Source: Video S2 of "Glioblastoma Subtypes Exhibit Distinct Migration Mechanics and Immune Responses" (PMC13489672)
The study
The authors induce high-grade gliomas in mice with SV40 large T antigen plus either PDGFB (called PDGF, a model of the proneural subtype) or NRAS G12V (called NRAS, a model of the mesenchymal subtype). They study cell migration, shape, force and tumour progression in the two models.

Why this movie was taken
Primary cells isolated from these tumours were grown as neurospheres, dissociated, plated on slices of healthy mouse brain for about 4 h, then filmed, so that both types are seen outside their original tumour. Left panel: PDGF cells; right panel: NRAS cells. Green: GFP in the tumour cells. Magenta: isolectin GS-IB4, used to label blood vessels; white is where the two colours overlap. Live confocal imaging, 10x objective, shown as maximum projections of a z-stack and registered to correct drift. One frame every 15 min; the printed clock runs from 0 to 960 min. Scale bars 100 µm.

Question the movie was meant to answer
How do PDGF and NRAS tumour cells move and what shapes do they take in healthy brain tissue, and do the two differ?

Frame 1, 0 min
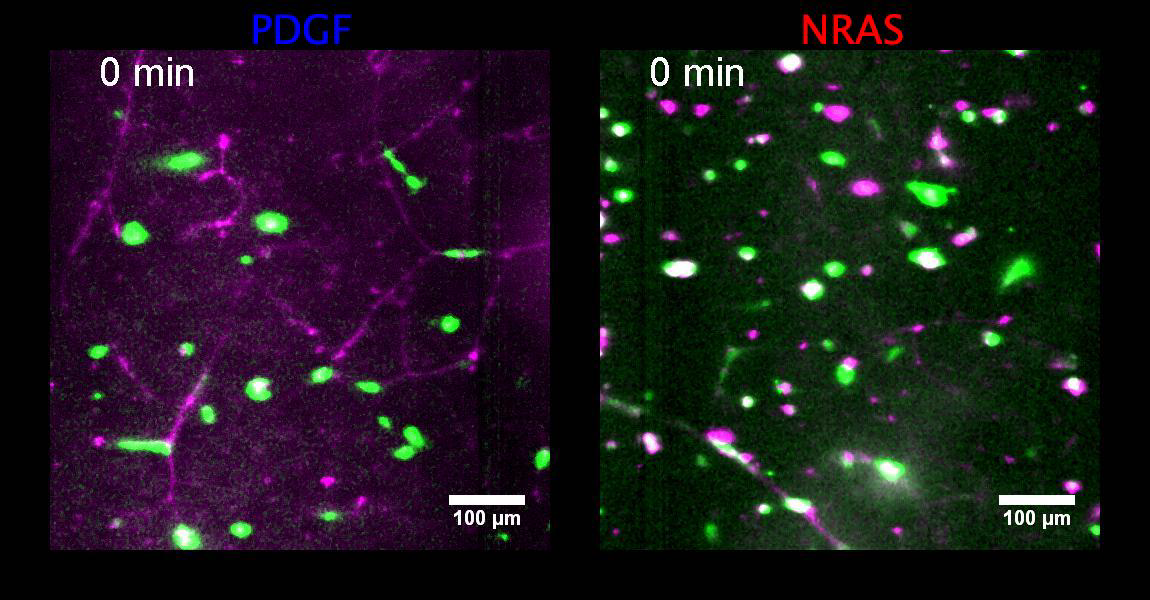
Glioblastoma cells of two driver genotypes have been seeded onto slices of healthy mouse brain, a soft, crowded tissue of neurons, glia and matrix crossed by capillaries. Glioma cells typically invade by extending a leading process, gripping vessel walls or neural fibres, and squeezing the nucleus forward with actomyosin force. Putting both types in tumour-free tissue asks whether their shape and motility belong to the cells themselves or depend on the tumour around them.

About 4 h after plating, both populations look to be in transition from suspended spheres to attached cells. Many GFP-positive cells are still round or oval with few visible processes. Some PDGF cells are already slender and spindle-like, several lying against or in line with isolectin-labelled capillaries, including at branch points, which suggests but does not prove that they use vessels as tracks. Among NRAS cells, a few are broad and angular with short protrusions, and some sit along a large vessel.

The NRAS slice also holds many compact isolectin-positive bodies. Isolectin also binds microglia and macrophages, so these are probably such cells or dying cells that took up the label. Where they coincide with GFP, the projection cannot separate uptake or contact from stacking in depth. A single frame says nothing yet about movement.

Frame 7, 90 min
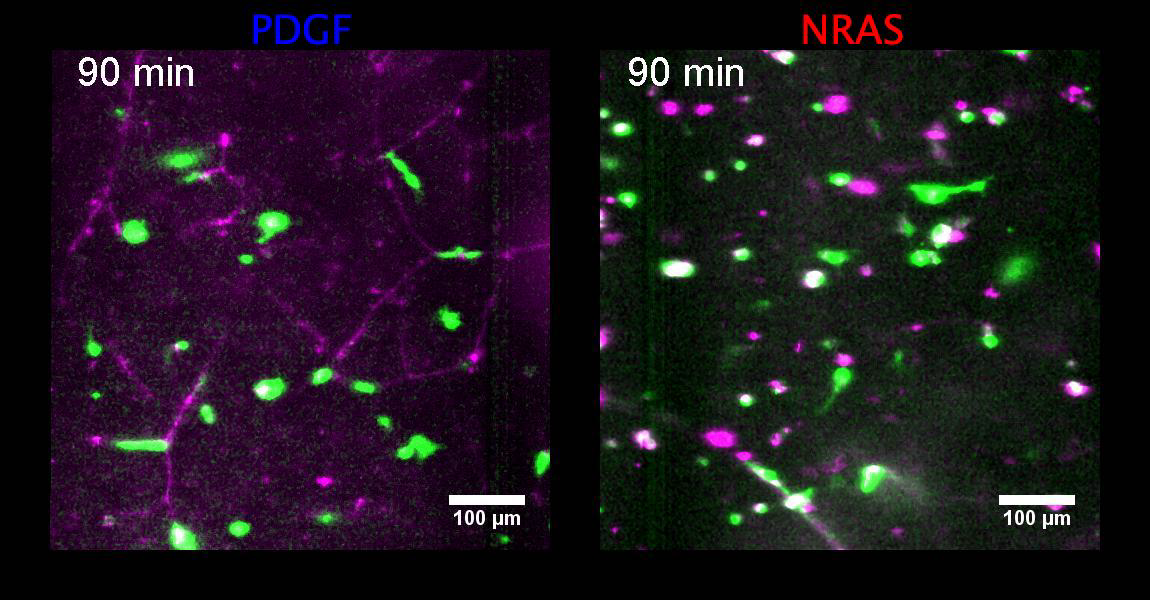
The NRAS cells are the first to polarise and also the first to move, while PDGF cells mostly hold position. On the large vessel, a spindle-shaped NRAS cell slides about 50 µm along the wall, mostly by 60 min, and touches a double-positive cell further along: early vessel-guided travel. A small rounded NRAS cell shifts about 30 µm up against an isolectin-positive body. Others send out processes before their bodies follow: the broad NRAS cell lengthens one protrusion by about 50 µm with its body still, and a cell beside an isolectin-positive body grows a tapered process from about 45 min. Probably actin and microtubules build a process that finds grip before myosin drives the nucleus forward.

PDGF spindles on capillaries stay put, so alignment alone does not show vessel-guided travel. Off the vessels, a rounded cell puts out a short protrusion and a small cluster becomes irregular.

In the NRAS slice, one apparently double-positive cell resolves into two bodies: the isolectin-rich one, still GFP-positive, shifts about 30 µm away. It could be a phagocyte carrying tumour material or a labelled tumour cell. A small isolectin-positive body also moves and changes shape, which favours live microglia or macrophages for at least some of them.

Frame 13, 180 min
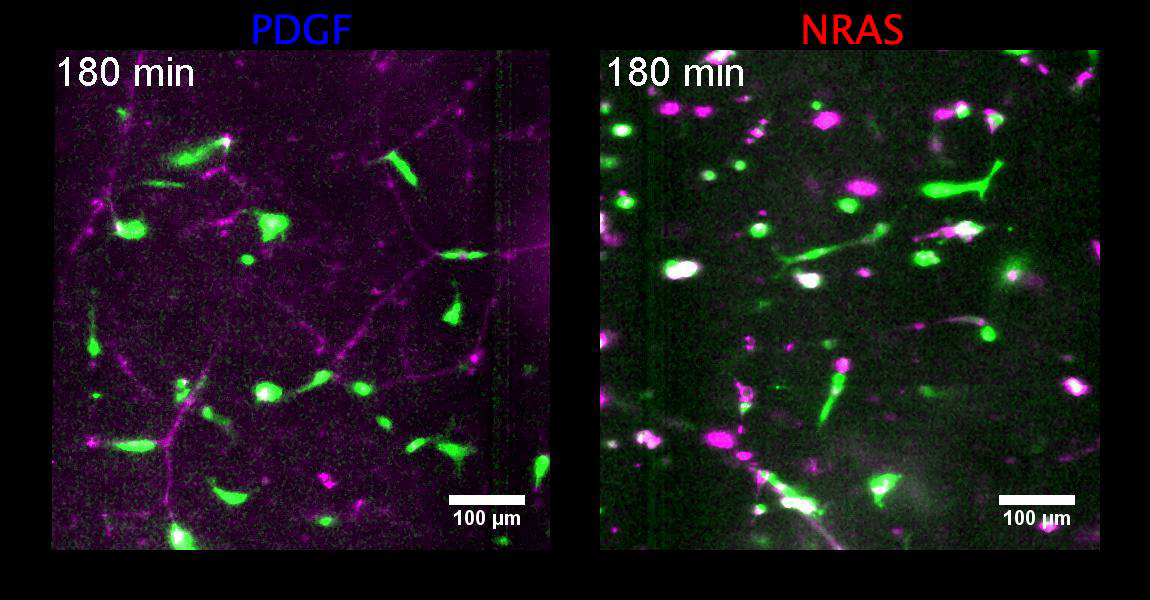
Both populations are now polarising and gripping the tissue, so the early contrast, active NRAS cells against quiet PDGF cells, is narrowing. The broad NRAS cell keeps its body nearly still while its leading process forks, probably testing two adhesion paths. Below it, an oval cell stretches into a thin spindle between about 105 and 135 min and appears joined by a strand to a dimmer GFP-positive body. This could be contact between cells or one cell's process; the projection cannot tell. Not every NRAS cell needs a long process: the small rounded one slips about 40 µm around its isolectin-positive neighbour, staying compact.

PDGF cells now elongate too, and a few translocate: a rounded cell off the vessels flattens and shifts about 45 µm, a fragmented-looking one shifts about 50 µm toward a capillary, and an irregular cluster separates into two cells. Two capillary-aligned spindles barely move, so vessel contact still doesn't predict travel.

In the NRAS slice, a mobile isolectin-positive body reaches a diffuse GFP-positive cell by about 150 min and stays. Microglial inspection is plausible; engulfment is not shown.

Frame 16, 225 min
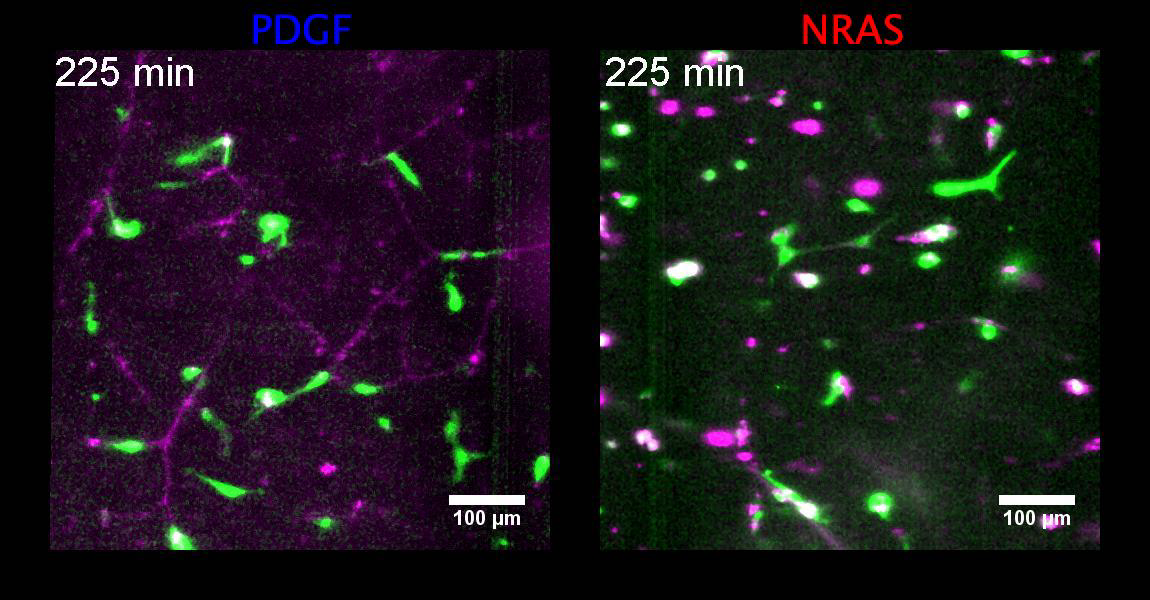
Both cell types now extend and retract processes, so protrusion alone no longer separates them. The broad NRAS cell shows traction beginning: its upper branch lengthens as its rear advances about 15 µm, while the lower branch stays short. That branch has probably found firmer adhesion, letting myosin draw the body forward.

Other NRAS cells withdraw. The spindle below it gathers into a compact body at one end by 210 min, leaving a thinner strand to the dimmer body and meeting a rounded cell that moved in. Another spindle shortens as its isolectin-positive neighbour shifts alongside. Near the large vessel, an angular cell rounds up, through lost adhesion or possibly before division.

PDGF cells show more vessel-directed extension than before: one capillary spindle lengthens along its vessel, and a fragmented-looking cell becomes compact against another. Off the vessels, one cell stretches into a long spindle and the recently separated pair regroups into a branched shape, so that earlier separation was temporary.

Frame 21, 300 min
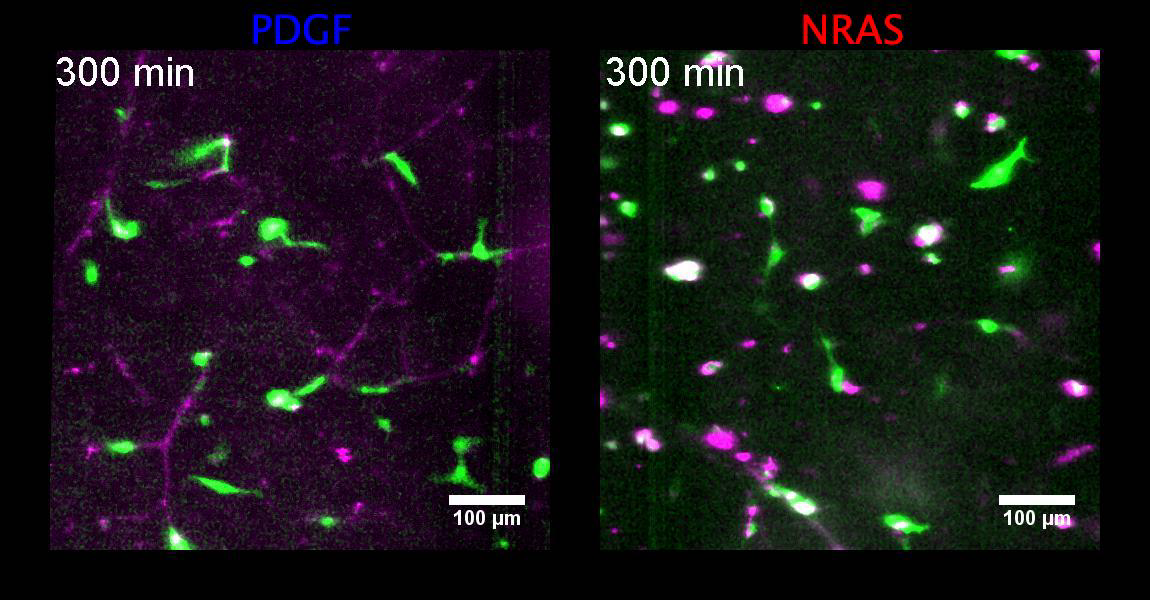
Both types now convert protrusion into movement of the cell body. The broad NRAS cell drags its rear forward by roughly 50 µm while its tip gains about half that, so it becomes shorter and thicker, and its lower branch disappears. This fits myosin contraction pulling toward the better-anchored branch. Near the large vessel, the rounded NRAS cell re-spreads as one body and crawls about 35 µm away, so its rounding was a pause before migration, probably not mitosis.

PDGF cells move too. An elongated cell below a capillary reaches it by about 255–270 min, and GFP then spreads along the vessel, where the projection blurs it with the spindle already there. Another shifts roughly 25 µm along its capillary, direct if modest support for vessel-guided travel in PDGF cells. Off the vessels, another travels about 70 µm by 285 min and compacts, the longest PDGF journey so far, and one grows a long process into the parenchyma.

NRAS contacts prove transient: the strand to the dimmer body is lost, and that body joins another cell by 285–300 min, favouring two separate cells. Beside a double-positive body, a GFP-positive cell abruptly shrinks, through death, uptake or movement in depth.

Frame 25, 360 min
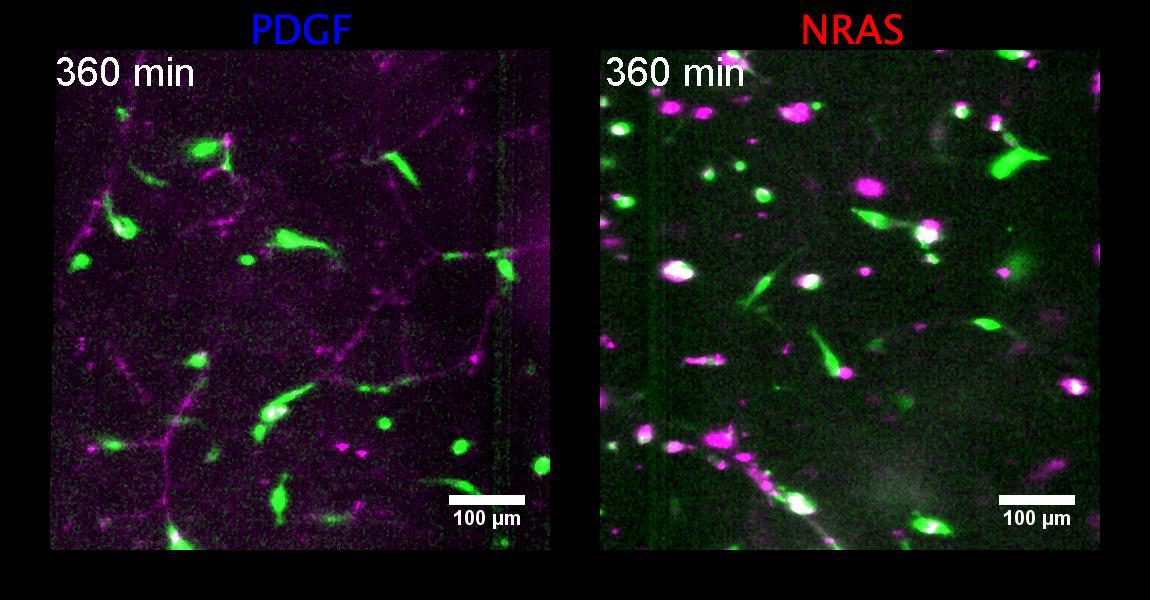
Both populations are repolarising as they move, retracting one process and committing to another. A PDGF cell off the vessels advances about 70 µm, mostly by 330 min, as its spindle shortens and rounds, then puts out processes roughly across its former axis. Another fits two-step glioma migration: its process stays extended while the rounded body flows into it by 345 min, probably as myosin pushes the nucleus forward.

At a capillary junction, a PDGF cell swings its body from an off-vessel process toward a descending capillary, more evidence that vessels can steer cells. The branched pair separates again, so its contact was temporary.

The broad NRAS cell forks again and by 360 min points along a new branch with little net body movement, so its earlier grip was not a lasting commitment. The NRAS cell that left the large vessel's neighbourhood keeps crawling, another 35 µm or so behind a short leading end. A smaller NRAS cell stretches until it appears to touch a double-positive body; another leaves its rounded neighbour and moves about 40 µm as a thin spindle. NRAS cells therefore also become slender, and neither shape nor motility cleanly separates the types yet.

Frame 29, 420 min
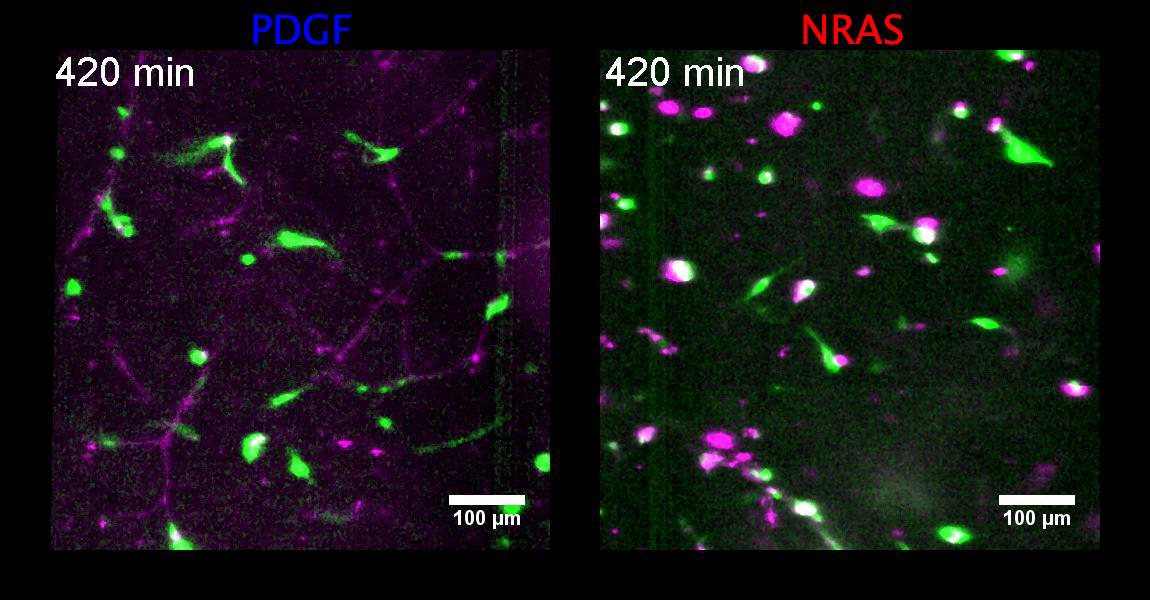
The PDGF cells are now the more mobile population, a modest reversal of the early contrast: about a third of them shift more than 20 µm within the hour, against roughly a fifth of NRAS cells. The cell that swung onto the descending capillary travels about 50 µm down it, clear vessel-guided movement. Vessels are not required, though. One off-vessel cell extends a process by 390 min, then its rounded body jumps roughly 45 µm to where the process pointed by 405 min. This is saltatory motion, probably slow anchoring followed by rapid actomyosin-driven transport of the nucleus. A formerly round neighbour thins into a strand over 100 µm long, and a double-positive body detaches from its capillary spindle and rounds up. Near the upper capillary, another cell retracts, then reaches the opposite way.

Most NRAS spindles hold shape and position, but not all NRAS cells are still: the cell crawling from the large vessel covers another 35 µm or so, steadily rather than in jumps. The broad cell retracts its rear and becomes a wedge, its body advancing only about 25 µm. Isolectin-positive bodies around the large vessel rearrange faster than most of these tumour cells, consistent with live microglia or macrophages. One hour cannot establish a lasting subtype difference.

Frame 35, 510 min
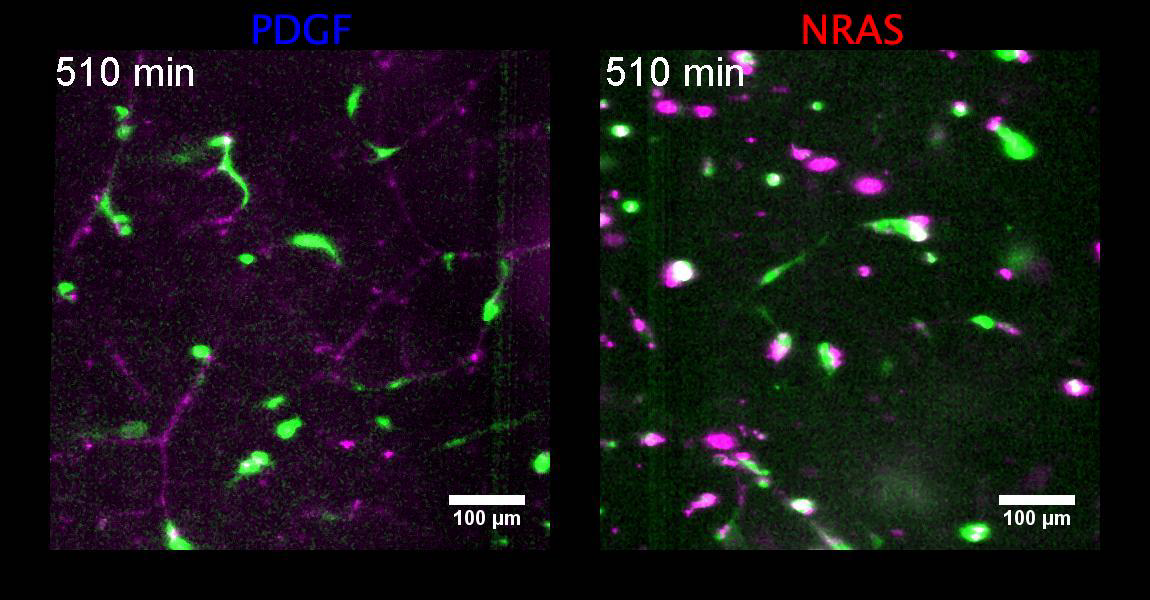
PDGF cells keep translocating, while several NRAS cells gather around contact points. Off the vessels, one PDGF cell stretches out a process by 465 min, then its body advances about 50 µm by 495 min, repeating the saltatory pattern. The long strand slides about 40 µm along its own axis. Near the upper capillary, a stretched cell resolves by 495 min into two bodies about 70 µm apart. No rounding preceded this, so two overlapping cells parting is likelier than mitosis. Other PDGF cells extend toward or along capillaries.

The broad NRAS cell abruptly withdraws its pointed end between 450 and 465 min and becomes teardrop-shaped, still tethered to a double-positive body, probably because its front lost adhesion. Another slides up against its double-positive partner, and a spindle beside an isolectin-positive body retracts and rounds. One NRAS spindle lengthens its process while its body advances only about 20 µm. The cell that has crawled from the large vessel goes about 30 µm further and comes to rest, compact, by 495 min.

A double-positive body travels about 80 µm with its GFP inside the isolectin-rich outline, outpacing most tumour cells. That favours a phagocyte carrying tumour material, though uptake itself was not seen.

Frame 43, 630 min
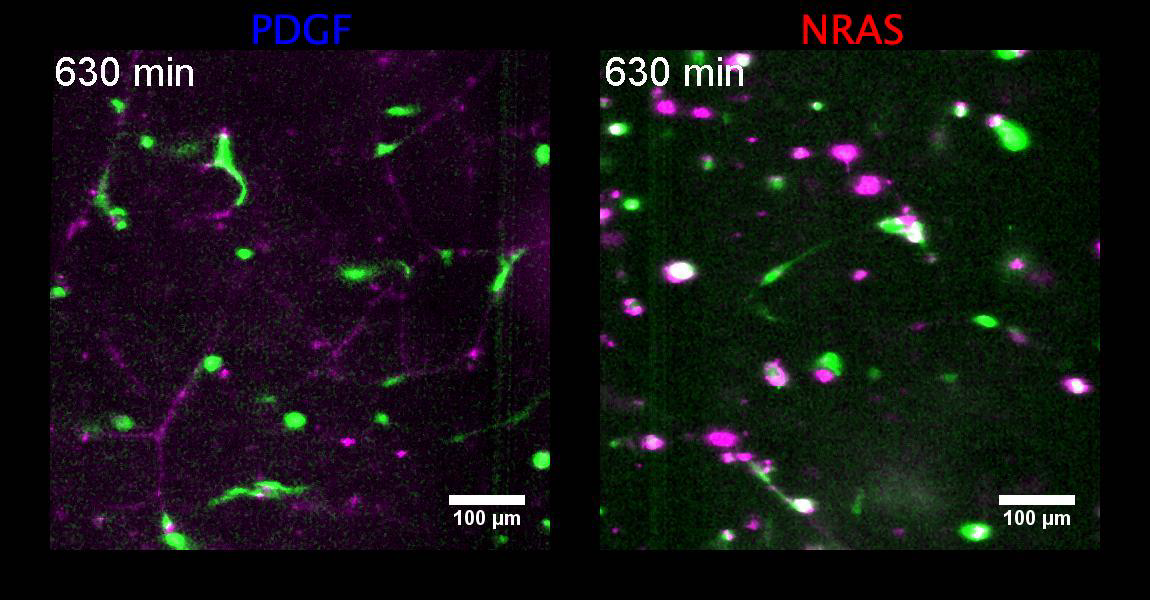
PDGF cells keep reshaping and moving, while most NRAS cells stay anchored, so the motility difference now persists across several intervals. Off the vessels, a curved PDGF cell advances about 40 µm as it rounds by 555 min, while a thin process grows ahead and reaches a nearby capillary by about 570 min; its body then follows a further 35 µm toward it. This suggests pulling along an anchored process, but more gradually than the earlier jumps. The cell that had descended its capillary now climbs back about 40 µm and lengthens toward the junction: vessels guide this cell without fixing its direction. A GFP-positive cell containing isolectin signal spreads into a spindle about 130 µm long. Another PDGF cell rounds by 555 min and stays round, undivided.

NRAS cells mainly rearrange their contacts. The teardrop cell broadens almost in place, a spindle holds position, and the cell against a double-positive partner shortens. Another, previously intermingled with an isolectin-positive body, now rounds beside it. A further isolectin-positive body shifts onto the diffuse GFP-positive cell, whose GFP dips at 630 min. That cell has faded since before any such contact, so movement in depth or slow loss explains it at least as well as clearance.

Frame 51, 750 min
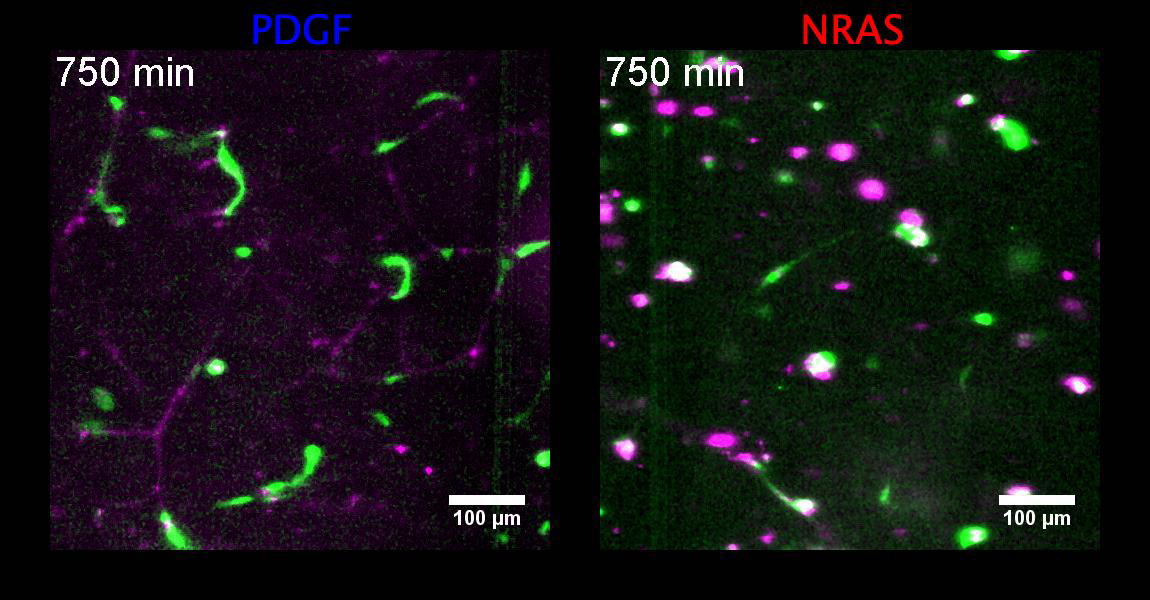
PDGF cells keep turning anchored processes into body movement, with or without a vessel. The PDGF cell that had rounded grows a process by 690 min. Its body then travels about 50 µm, mostly after 705 min, to meet the isolectin-containing spindle, so rounding was a pause, probably for readhesion, before another saltatory step. At a capillary bend, another cell curves its process ahead, and its rounded body progressively flows in, leaving a compact hook by 750 min. This suggests the nucleus can follow a strongly bent path. The cell that climbed its capillary turns through the junction onto another branch, its bulk leaving a thin GFP-positive trail.

NRAS spindles and the teardrop cell hardly travel, while the cell against a double-positive partner rounds further. A double-positive body moves about 60 µm onto a GFP-positive cell, intermingling by 690 min; phagocyte engagement is plausible, engulfment unproven. Elsewhere the isolectin-positive body leaves and diffuse GFP reappears, weakening the earlier clearance interpretation.

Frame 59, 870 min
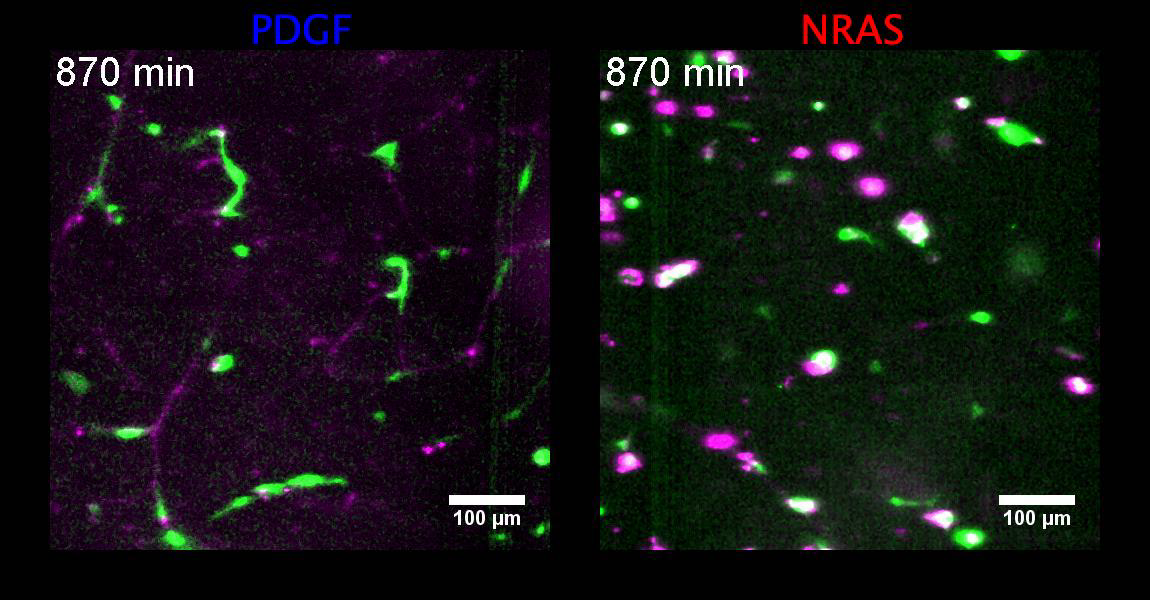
A slender NRAS cell now shows the two-step migration seen mainly in PDGF cells and, earlier, in the broad NRAS cell. The NRAS spindle that had held position finally moves along its long-standing process: its body creeps about 50 µm by 825 min, then covers a similar distance by 855 min as the process shortens and bends. Probably the front anchorage held until myosin contraction released or overcame the rear, so earlier stillness was not inability to move. Another NRAS cell grows a process of about 65 µm while its body barely shifts. A third, tethered near isolectin-positive bodies, loses its long strand and becomes compact. The teardrop cell stays put.

PDGF cells remain active: one elongates along a capillary by 810 min and slides toward the junction. Off the vessels, a bulky cell near the isolectin-containing spindle flattens in line with it, then extends away. Near the upper capillary, two bodies converge into one mass by 855 min; the projection cannot show whether they are separate cells. By 870 min the hooked cell starts a new process down the descending capillary.

A double-positive body travels about 110 µm to the extending NRAS cell, consistent with a migrating phagocyte.

